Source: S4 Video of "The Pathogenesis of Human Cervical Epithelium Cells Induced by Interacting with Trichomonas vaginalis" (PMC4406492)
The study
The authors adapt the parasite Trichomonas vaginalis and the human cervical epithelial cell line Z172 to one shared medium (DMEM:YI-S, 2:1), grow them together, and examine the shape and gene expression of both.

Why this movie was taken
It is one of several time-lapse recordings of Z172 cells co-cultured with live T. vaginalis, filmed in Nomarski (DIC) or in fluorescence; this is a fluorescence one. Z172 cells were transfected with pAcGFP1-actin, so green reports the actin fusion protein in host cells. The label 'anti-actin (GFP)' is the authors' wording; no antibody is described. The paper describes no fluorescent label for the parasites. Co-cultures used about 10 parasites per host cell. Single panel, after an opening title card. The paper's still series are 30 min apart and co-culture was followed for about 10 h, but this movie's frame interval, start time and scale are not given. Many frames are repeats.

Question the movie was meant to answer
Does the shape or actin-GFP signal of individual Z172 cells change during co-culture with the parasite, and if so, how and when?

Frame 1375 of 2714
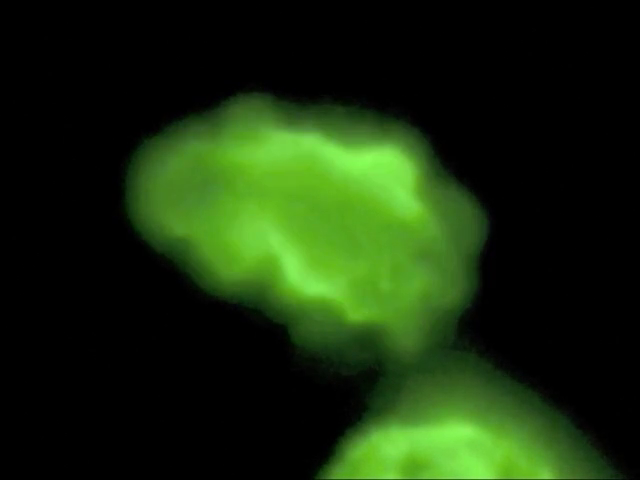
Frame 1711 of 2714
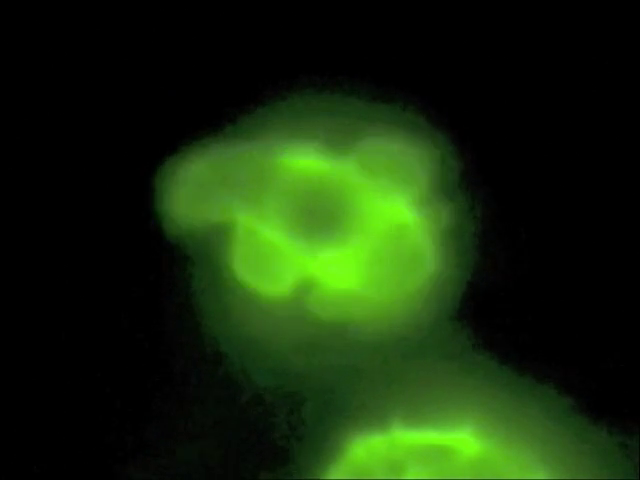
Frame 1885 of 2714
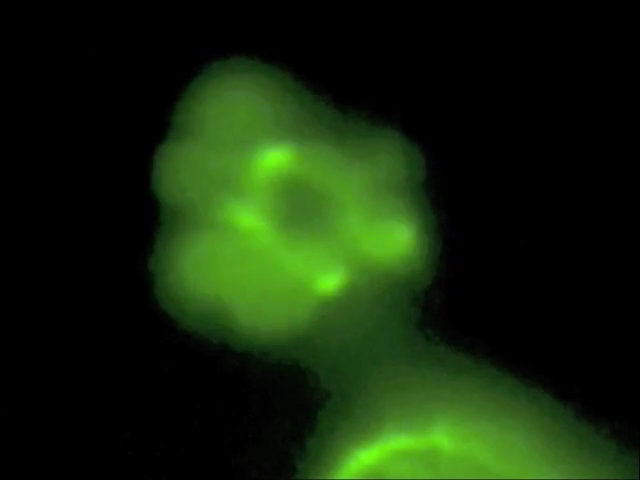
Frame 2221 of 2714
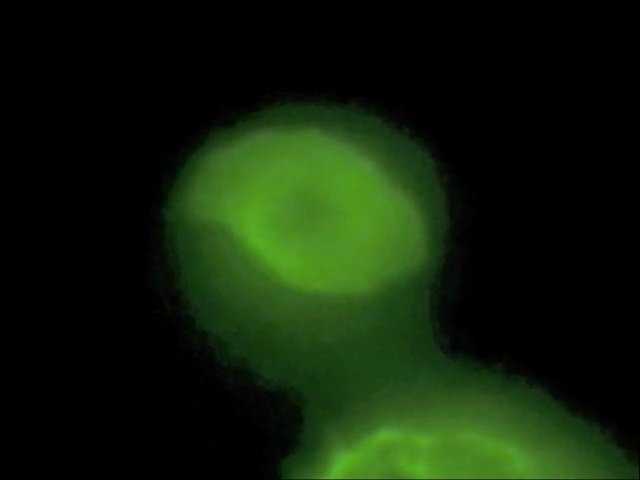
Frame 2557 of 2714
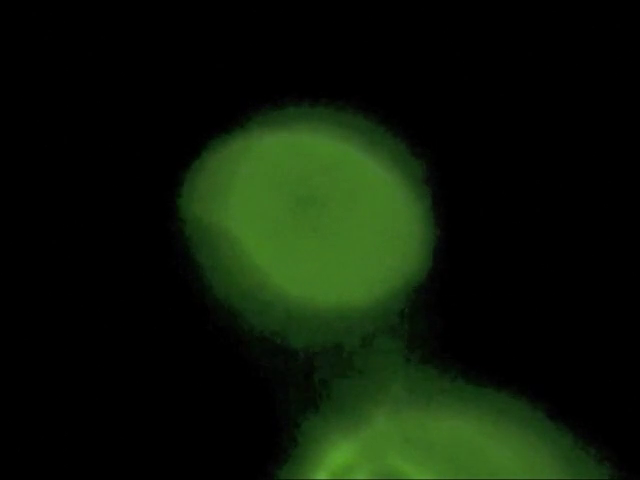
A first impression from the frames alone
Cytoplasm swings from side to side around a nearly stationary nuclear region. The small round actin-poor disc stays in nearly the same place while large lobes and actin-rich foci exchange sides around it (1711, 1743, 1819, 1895, 1971). Rolling or drift of the whole cell should have carried the disc along, so this weakens the rolling alternative in note 14. Oscillating poorly adherent cells are known to squeeze cytoplasm between opposite cortical regions. A fixed centre suggests that the nucleus is still anchored, perhaps by residual ventral adhesions or a contracted perinuclear actin cage, while the outer cortex has become free. That would make this a decoupled cortex on a tethered core, more specific than ordinary apoptotic blebbing.

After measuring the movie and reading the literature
Blebs roam around a stationary cell core
In the one blebbing cervical cell filmed with the parasite, bubbles of cytoplasm keep appearing on different sides while a small core, possibly the shrunken nucleus, stays almost still and shows no measurable turning.

What could not be tested comes first: there is no DNA dye, adhesion or myosin readout and no frame interval, so neither the identity of the core nor anchoring can be decided. Everything below concerns 1 of 1 blebbing cell.

A cell that has lost its spread shape can move its contents by rolling, by sloshing cytoplasm between two poles, or by blebbing. The first reader saw a dark actin-poor disc hold its place while lobes changed sides, and proposed a loose cortex around a tethered nucleus.

The near-stationary core is real from about frame 1700. In GFP the disc has standard deviations of 8.5 by 6.3 px and a median step of 4.5 px, while the bright-body centroid steps 14.7 px; an artificial moving disc was recovered to 2.3 px. The paper's S3 Video is the same cell filmed in DIC in synchrony (correlation 0.55 at zero lag only, outlines matching). There the core steps 2.2 px with no measurable rotation, lobe windows 10-18 px, and the neighbouring cell 1.0 px. Rolling is therefore unlikely.

Several measurements limit this. The core drifts about 20 px over the late movie. DIC texture persistence at lag 10 is low even in the core (0.13). The disc and the DIC granular body are offset by about 15 px. Before about 1666 the disc is not distinct.

The regular 'swing' is not confirmed. Opposite sectors are anticorrelated (-0.43) and there is a weak rebound at lag 7, which partly favour it, but no period is sustained and no surrogate test was run. DIC shows bubbles at many sites, often several at once. Motion stops by about 2120.

The simplest account is ordinary vigorous blebbing: cytoplasm enters bubbles at changing sites while the dense centre does not. The centre may be a shrunken nucleus with organelles; a vacuole or organelle cluster is possible. A high-drag body among mutually cancelling blebs would stay put without a tether, so anchoring is permitted, not shown.

The two other filmed fields do not bleb this way (0 of 4 movies), so repetition is untestable. The paper classes 8% of cells as apoptosis-like and Fig 4B/D appears to picture this cell, without analysing motion. The supplementary control figures were not opened.

Apoptotic blebbing driven by myosin is established, and nuclear anchoring in dying cells is discussed in PMC8508646 and reported in fly epithelium (PMC6658619). What remains new is one measurement in one cell. Interest is low.

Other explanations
1. Core actively tethered to substrate or by a perinuclear actin cage (first reader), about 12%. For: position and orientation nearly held. Against: it drifts; no ventral plane, adhesion marker or cage is resolved; a high-drag core among blebs whose pushes cancel would also stay. Needs interference reflection imaging and LINC/blebbistatin tests, none available.
2. Two-pole cortical oscillation, about 5-10%. For: opposite sectors -0.43, rebound 0.31 at lag 7. Against: no sustained period, blebs at many sites; surrogate test not run.
3. Whole-cell rolling, under 5%: in-plane rotation of the core not detected on a 5-deg grid; out-of-plane rolling should replace the core texture, but the low lag-10 persistence (0.13) weakens that argument.
4. Image-fixed optical artefact, under 3%: structure also in DIC, drifts, absent earlier.
5. (Independent of 1-4) disc is a vacuole or organelle cluster, not nucleus, about 25-30%: DIC shows granules, and a neighbouring cell in S1/S2 has vacuoles dark in GFP.

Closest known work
Nearest opened: PMC8508646 (passages read; review of force generation and nuclear collapse in apoptosis). Same: ROCK/myosin II apoptotic blebbing, and anchoring of the apoptotic nucleus to the cytoskeleton, described as an open question. Differs: anchoring evidence is from fly tissue; the passages read show no tracking of a core during blebbing. Left as new: only a position and rotation measurement of a core in one T. vaginalis-exposed cell.
PMC6658619 (opened, only the abstract passage returned): nucleus of cells committed to die anchored to basal adhesions by F-actin; differs - Drosophila leg epithelium.
PMC4632591 (abstract opening only): blebbing as an oscillatory form of surface dynamics.
PMC7817837 (abstract only): more fluid cytoplasm in expanding blebs.
PMC8665556, PMC5748870 (abstracts only): T. vaginalis induces apoptosis in SiHa cervical cells.
PMC1305479, recalled lead on cortical shape oscillations: could not be opened, so not tested.

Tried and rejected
Stationary disc as tracker artefact: rejected by planted moving disc. In-plane rolling: not detected. Sustained two-sided oscillation: no sustained period, but -0.43 opposite-sector anticorrelation stands unexplained by a surrogate. Steady rotation of lobes: net 1.4 of 35 rad. Lag-10 DIC persistence: weak, 0.13 versus 0.07, does not support long-term texture identity. First automatic tracker before 1590: unstable, not used. Fig 4 to movie-frame matching for time calibration: figures not available to scripts, not done.

